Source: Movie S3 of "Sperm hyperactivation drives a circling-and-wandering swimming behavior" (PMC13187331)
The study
The authors film bull sperm, thawed from frozen semen, in microfluidic chambers filled with a simple buffer (TALP) or a mucus-like fluid. They use caffeine to induce hyperactivation, a vigorous motility state with asymmetric tail beating, and measure how the cells swim and meet walls.

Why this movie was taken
It is part of the long-term tracking of single hyperactivated sperm in the mucus-like fluid, TALP + 1% polyacrylamide (shear-thinning, viscoelastic) + 6.0 mM caffeine. Two examples are stacked, one above the other: the top was recorded at 5 frames per second, the bottom at 15. Imaging is phase contrast, 10× objective, 38 °C. The curved line is the sidewall of a circular chamber, radius 600 µm, height 30 µm. Round dots are probably particles from the egg yolk extender. Coloured trails overlie the images; they appear to be sperm tracks, but the legend does not explain the colours. The top panel is black in the last frame. No clock or scale bar is visible in the frames supplied, and the playback speed is not stated.

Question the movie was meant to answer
How does an individual hyperactivated sperm move over time in this fluid, and does its way of swimming stay the same?

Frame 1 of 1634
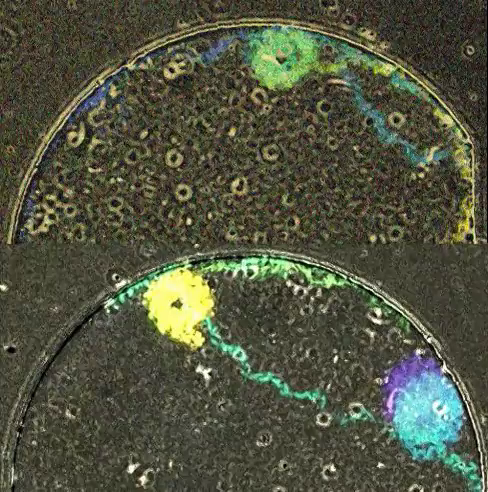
Each bull sperm is a self-propelled cell: dynein motors bend its flagellum, using ATP, and the travelling bends push the head forward. Caffeine, known to block phosphodiesterase and raise cAMP, also promotes a rise in flagellar calcium. The beat then becomes deep and lopsided, which is hyperactivation. In the female tract, this state is thought to help sperm leave the oviduct lining and penetrate mucus and the egg's coats. In earlier work on bull sperm, a lopsided beat turned a cell in circles unless the cell also rolled about its long axis, and 1% polyacrylamide suppressed rolling and so favoured circling (PMC8387022). A sidewall can also guide a sperm. The experiment asks whether one sperm keeps a single way of swimming.

The tracks overlaid from this first frame suggest that it need not. In both examples, dense round patches beside the wall, some with an empty centre, fit repeated circling with little net travel. Narrow, jagged tracks cross the interior, as expected of net progression with side-to-side head swing, and other stretches hug the wall. In the faster-recorded example the sperm itself is visible, at the chamber-facing edge of one patch. The tracks probably show whole recordings, so one frame cannot give the order of these behaviours, or prove that a single cell made them all.

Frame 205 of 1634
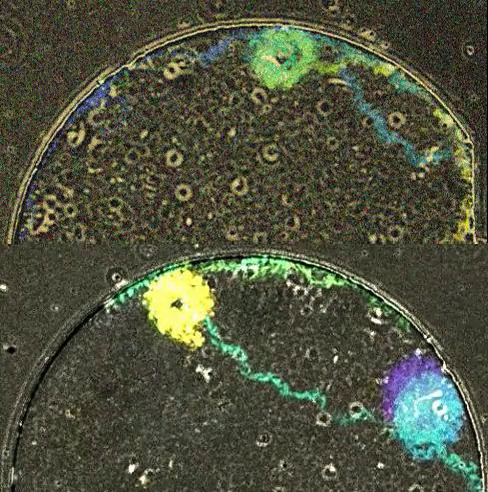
In the faster-recorded example, a hyperactivated sperm is swimming vigorously but staying in one place. It circles counterclockwise as viewed, head leading and curved tail trailing, and completes six to seven loops in this interval at roughly thirty movie frames each. The lopsided beat probably gives a steady turning torque, and the cell is probably not rolling often enough to average it out. The head's loops have a radius of very roughly 45 µm, and they lie mostly in one of the two offset discs that make up the patch.

In the slower-recorded example, the sperm is doing something different: it is wandering along the wall. It enters the view at about frame 55, follows the wall clockwise, turns back for a short stretch, then heads clockwise again and reaches the site of the round patch by about frame 205. The wall guides it without holding it to one direction. The tracks did not grow with either cell, which supports reading them as whole recordings. The static arc beside this example's interior track is an immotile cell or debris, not the tracked swimmer.

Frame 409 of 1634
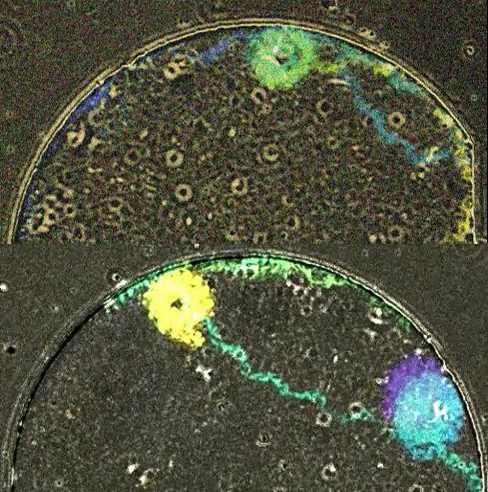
The hyperactivated sperm in the faster-recorded example is still circling counterclockwise beside the wall, about seven loops in this interval. Keeping one turning sense suggests that its bend bias has stayed on the same side and that the cell has not rolled over. It repeatedly comes near the wall yet turns back inward, so its turning outweighs wall capture here.

The sperm in the slower-recorded example changes its way of swimming. After a brief, faint turn at the site of the round patch, it follows the wall a little farther, then leaves it near frame 255 and crosses the interior along the jagged path, covering about 450 µm in 45 frames. It reaches the wall again by about frame 307 and follows it back counterclockwise. From about frame 382 it begins circling in the round patch. One cell in an unchanged fluid has therefore gone from wandering to circling. Its stroke evidently still propels it well while wandering; what changes is how fully its sideways turning is averaged out, probably by rolling, which this frame rate cannot show.

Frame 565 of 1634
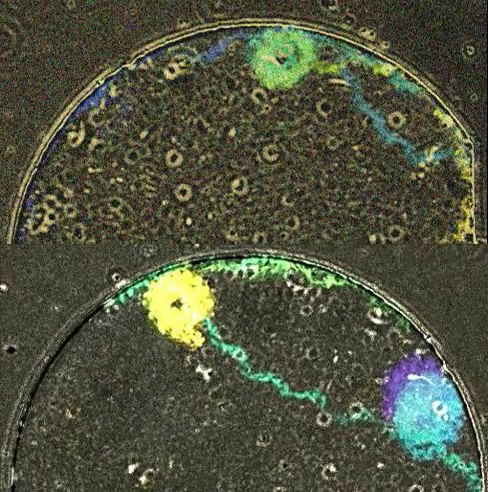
The sperm in the faster-recorded example keeps circling counterclockwise beside the wall, about five loops in this interval. Its lopsided beat has neither relaxed into progression nor let the wall capture it. A loop takes about thirty-two frames, so views spaced somewhat wider or closer than a loop can seem to step either way; the head-first swimming is consistently counterclockwise.

In the slower-recorded example, the sperm circles counterclockwise in the round patch by the wall until about frame 495, also taking roughly thirty-two frames per loop. It then stops looping and swims off clockwise along the wall, covering roughly half a millimetre before it reaches the edge of the view near frame 562. This is a return from circling to wandering after only three to four loops in all. Nothing in the scene visibly changed and no particle contact or neighbour prompted it, so the change probably came from the cell, perhaps through resumed rolling or a smaller bend asymmetry, although the nearby wall may have helped.

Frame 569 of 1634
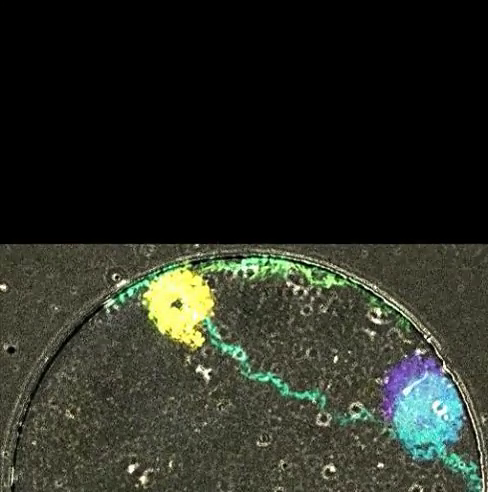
The sperm in the faster-recorded example is still circling counterclockwise beside the wall. Over just four frames the head slides along the patch's far edge toward the chamber interior and points that way, with the curved tail trailing behind it toward the wall. This short advance, about an eighth of a turn, fits the loop time of about thirty-two frames. The flagellum is therefore probably keeping its bend bias on the same side.

The slower-recorded example has gone black because its clip ended, which says nothing about that cell's fate. Its sperm had already stopped circling and was last seen wandering along the wall at the edge of the view.

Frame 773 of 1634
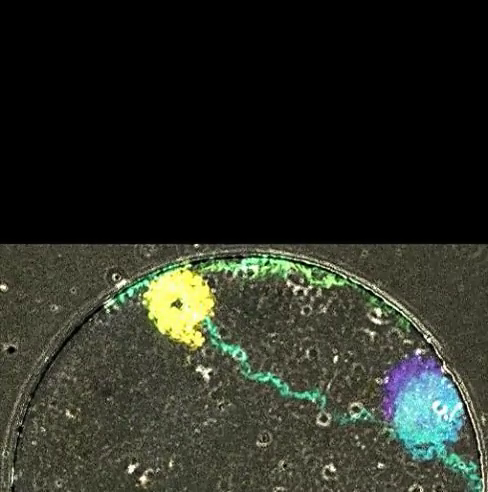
The hyperactivated sperm keeps circling counterclockwise beside the wall, making between six and seven loops in this interval at about thirty-one frames each. Head first and tail curved behind, it passes the chamber side, the low edge of the patch, the particle and the wall side in turn, so the flagellum apparently stays bent mainly toward the same side. Its loop time has hardly changed since the start, which suggests a steady turning torque.

Each time the sperm comes near the wall it turns away again, so the wall does not capture it. It also swims past or over the particle repeatedly without stopping. The loops now lie mainly in the second of the two discs: their centre has wandered by several tens of micrometres while the loop time stayed the same. Such drift is expected when each turn differs slightly from the last. No mode switch is visible.

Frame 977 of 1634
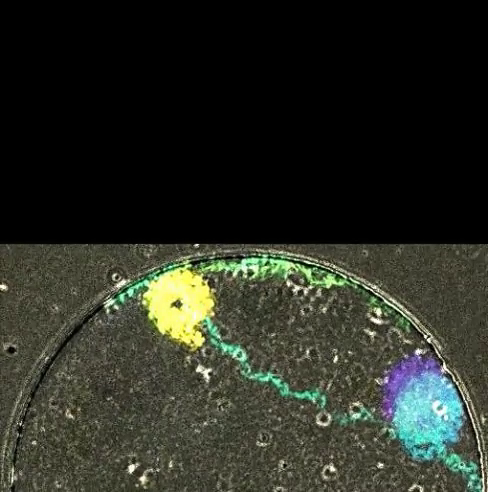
The sperm circles counterclockwise for about six more loops, then leaves. Until about frame 960 its loop time stays close to thirty-two frames, and the loops lie in the second disc with their centre still edging toward the patch's lower side. It passes over the particle more than once without sticking.

Near frame 961 the head reaches the low side of the patch and does not turn back. Within twenty frames the sperm swims out along the jagged track beside the wall and reaches the edge of the view at about frame 979. This is a visible switch from circling to net progression, after some thirty loops in one sense. It takes less than a single loop to happen, and the cell swims off without slowing, so it was not exhausted or stuck. A brief return of rolling, or a drop in bend asymmetry, could release it from the circle; neither can be resolved here. The wall is close, but the sperm had passed near it many times without leaving.

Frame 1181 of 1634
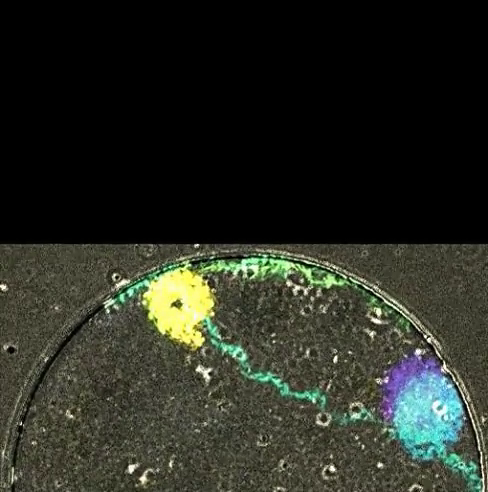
The hyperactivated sperm is now wandering. Briefly out of view, it returns at about frame 1009 where it had left, so it is very probably the same cell. It skirts the lower part of its old circling site without resuming loops, then crosses the chamber interior from about frame 1033 to 1102, a straight distance of about 700 µm. Its head swings from side to side along the jagged path, so the beat is still deep, but the path no longer closes into circles.

The head advances about 10 µm per movie frame, much as it did while circling. The switch therefore changed the cell's turning far more than its propulsion. This fits earlier work in which rolling let bull sperm with a lopsided beat swim progressively (PMC8387022), though rolling is too fast to see here.

On reaching the wall, the sperm follows it counterclockwise until about frame 1150, then reverses and heads back clockwise. The wall guides it without fixing its direction.

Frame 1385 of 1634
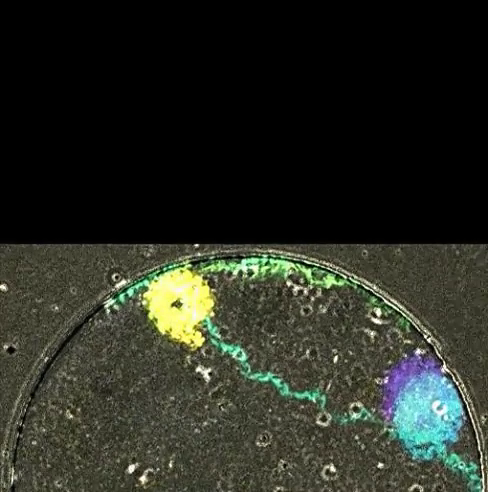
The sperm keeps wandering along the wall, then returns to circling. It follows the wall clockwise, slowing for a short stretch around frames 1207 to 1222, until about frame 1260. There it reverses and swims back counterclockwise, covering roughly 600 µm of wall in about 60 frames. It was thus held near the wall over a long distance, yet could turn round.

From about frame 1322 it lingers at the wall beside the second patch, and from about frame 1355 it swings away and circles counterclockwise. By the end of the interval it has made roughly one loop. The full sequence for this cell is circling, crossing the interior, wall-following and circling again, in an unchanged fluid. The change is therefore reversible. Its turning sense matches the earlier episode, as expected if the flagellum is still biased toward the same side and the same face of the cell is toward the surface.

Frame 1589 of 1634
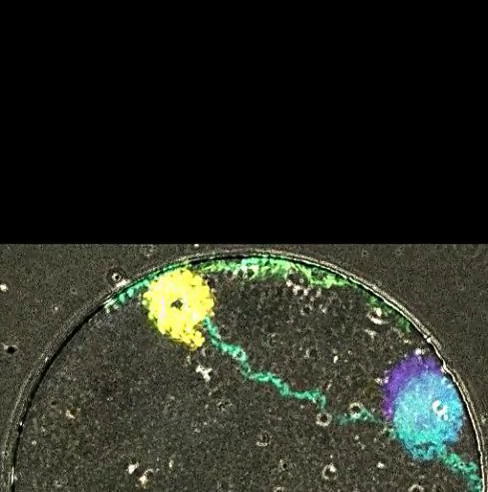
The sperm is circling in the second wall-side patch, counterclockwise as before, and completes between six and seven loops in this interval at about thirty-two frames each. Its pale head and tail are hard to see against the dense track, but the head moves around the empty centre loop after loop. At the old site the particle remains unchanged and no cell is beating there.

The head's loops have a radius of about 50 µm, and this patch and each earlier disc are all very roughly 170 µm across. The loop time, turning sense and head speed also match the first episode. After a long stretch of wandering, the cell has therefore returned to nearly the same average path curvature. That suggests its underlying bend asymmetry was kept, or restored, while a second factor, possibly rolling, decided whether the asymmetry closed the path into circles. The empty centre shows that these loops run around a steadier point than the earlier, wandering ones.

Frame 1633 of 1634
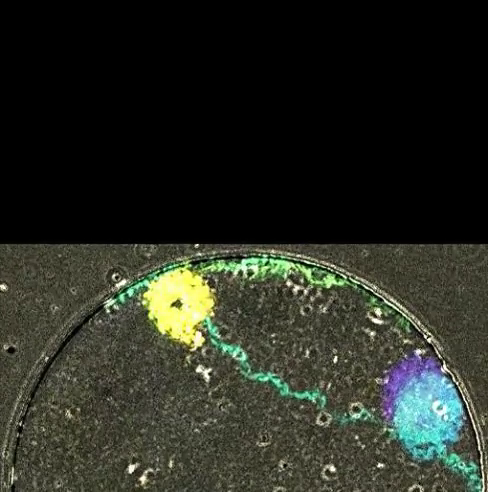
The sperm is still circling counterclockwise in the second patch as the recording ends, making a little over one more loop. By the last view its head is low in that patch, on the small lobe facing the chamber interior, outside most of its earlier loops. The centre of its loops is therefore shifting at the end, which also explains how that lobe arose.

For the movie's question, this sperm was seen to circle, leave, cross the interior, follow the wall and circle again. One hyperactivated cell can thus change its swimming mode, and change back, in an unchanged fluid. Its head speed was similar while circling and while crossing the interior, so turning, rather than lost power, separates these modes. Intermittent rolling is a likely cause, because rolling is known to average out a lopsided beat. A drifting flagellar asymmetry, perhaps through calcium, or encounters with the wall could also contribute; rolling, beat shape and calcium were not resolved here.

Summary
Dynein motors bend the sperm's flagellum. Caffeine, known to raise cAMP and promote a calcium rise, makes the beat deep and lopsided, so a cell that does not roll turns in loops. In the 15 frames-per-second example, one hyperactivated sperm circled counterclockwise beside the wall for about thirty loops, until about frame 960. It then left, was briefly out of view, crossed the interior (about 1033–1102), followed the wall with two reversals (near 1150 and 1260), and from about 1355 to the end circled counterclockwise again in a second wall-side patch. In the 5 frames-per-second example, a sperm wandered along the wall from about frame 55, crossed the interior, returned along the wall, circled counterclockwise from about 382 to 495, then wandered away along the wall before its clip ended. Loops take about thirty-two movie frames in both. If each movie frame is one recorded frame, that is about 2 s in the faster-recorded and 6.5 s in the slower-recorded example, but playback speed is not stated.

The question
The movie answers this: an individual hyperactivated sperm does not keep a single way of swimming. Both cells alternate between circling, with little net travel, and wandering through the interior or along the wall. The switches are visible, for instance when the faster-recorded cell leaves its circle near frame 961 and when the slower-recorded cell stops circling near 495. The change is reversible, since the first cell circles again from about 1355. Head speed is about 10 µm per movie frame both while circling and while crossing the interior, so the modes differ mainly in turning. The cause is not shown: rolling, beat shape and calcium are not resolved. Identity is assumed while the first cell is out of view for about 30 frames, but it returns where it left.

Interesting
1. After a long wandering stretch, the sperm circled again with the same turning sense, loop time (about thirty-two frames) and loop radius (roughly 45–50 µm). Its bend asymmetry may persist, while intermittent rolling hides it during wandering; in earlier bull sperm work, non-rolling cells circled and rolling cells progressed (PMC8387022). I am confident of the match and moderately so of the explanation. Imaging head flicker at 100 frames per second through several switches, with a calcium dye, would test it.

2. Circling episodes differ greatly in length: at least thirty loops, then at least eight, in one cell, but only three to four in the other. In the long episode the loop centre drifted by roughly 75 µm, while the later one kept an empty centre. Switching may be random, or the departure may need a chance event at a particular place on the loop. Confidence is low with three episodes. Collecting episode durations from many cells, at several polymer concentrations, would show whether leaving has a constant rate.

3. All three circling patches abut the sidewall, yet the sperm passed near the wall on loop after loop without being captured, and wandering cells followed it for hundreds of micrometres. The wall may collect wandering sperm, so that circling tends to start there, rather than hold circling ones. Confidence is low to moderate. Comparing where circling starts in larger chambers, or after releasing cells at the centre, would test this.

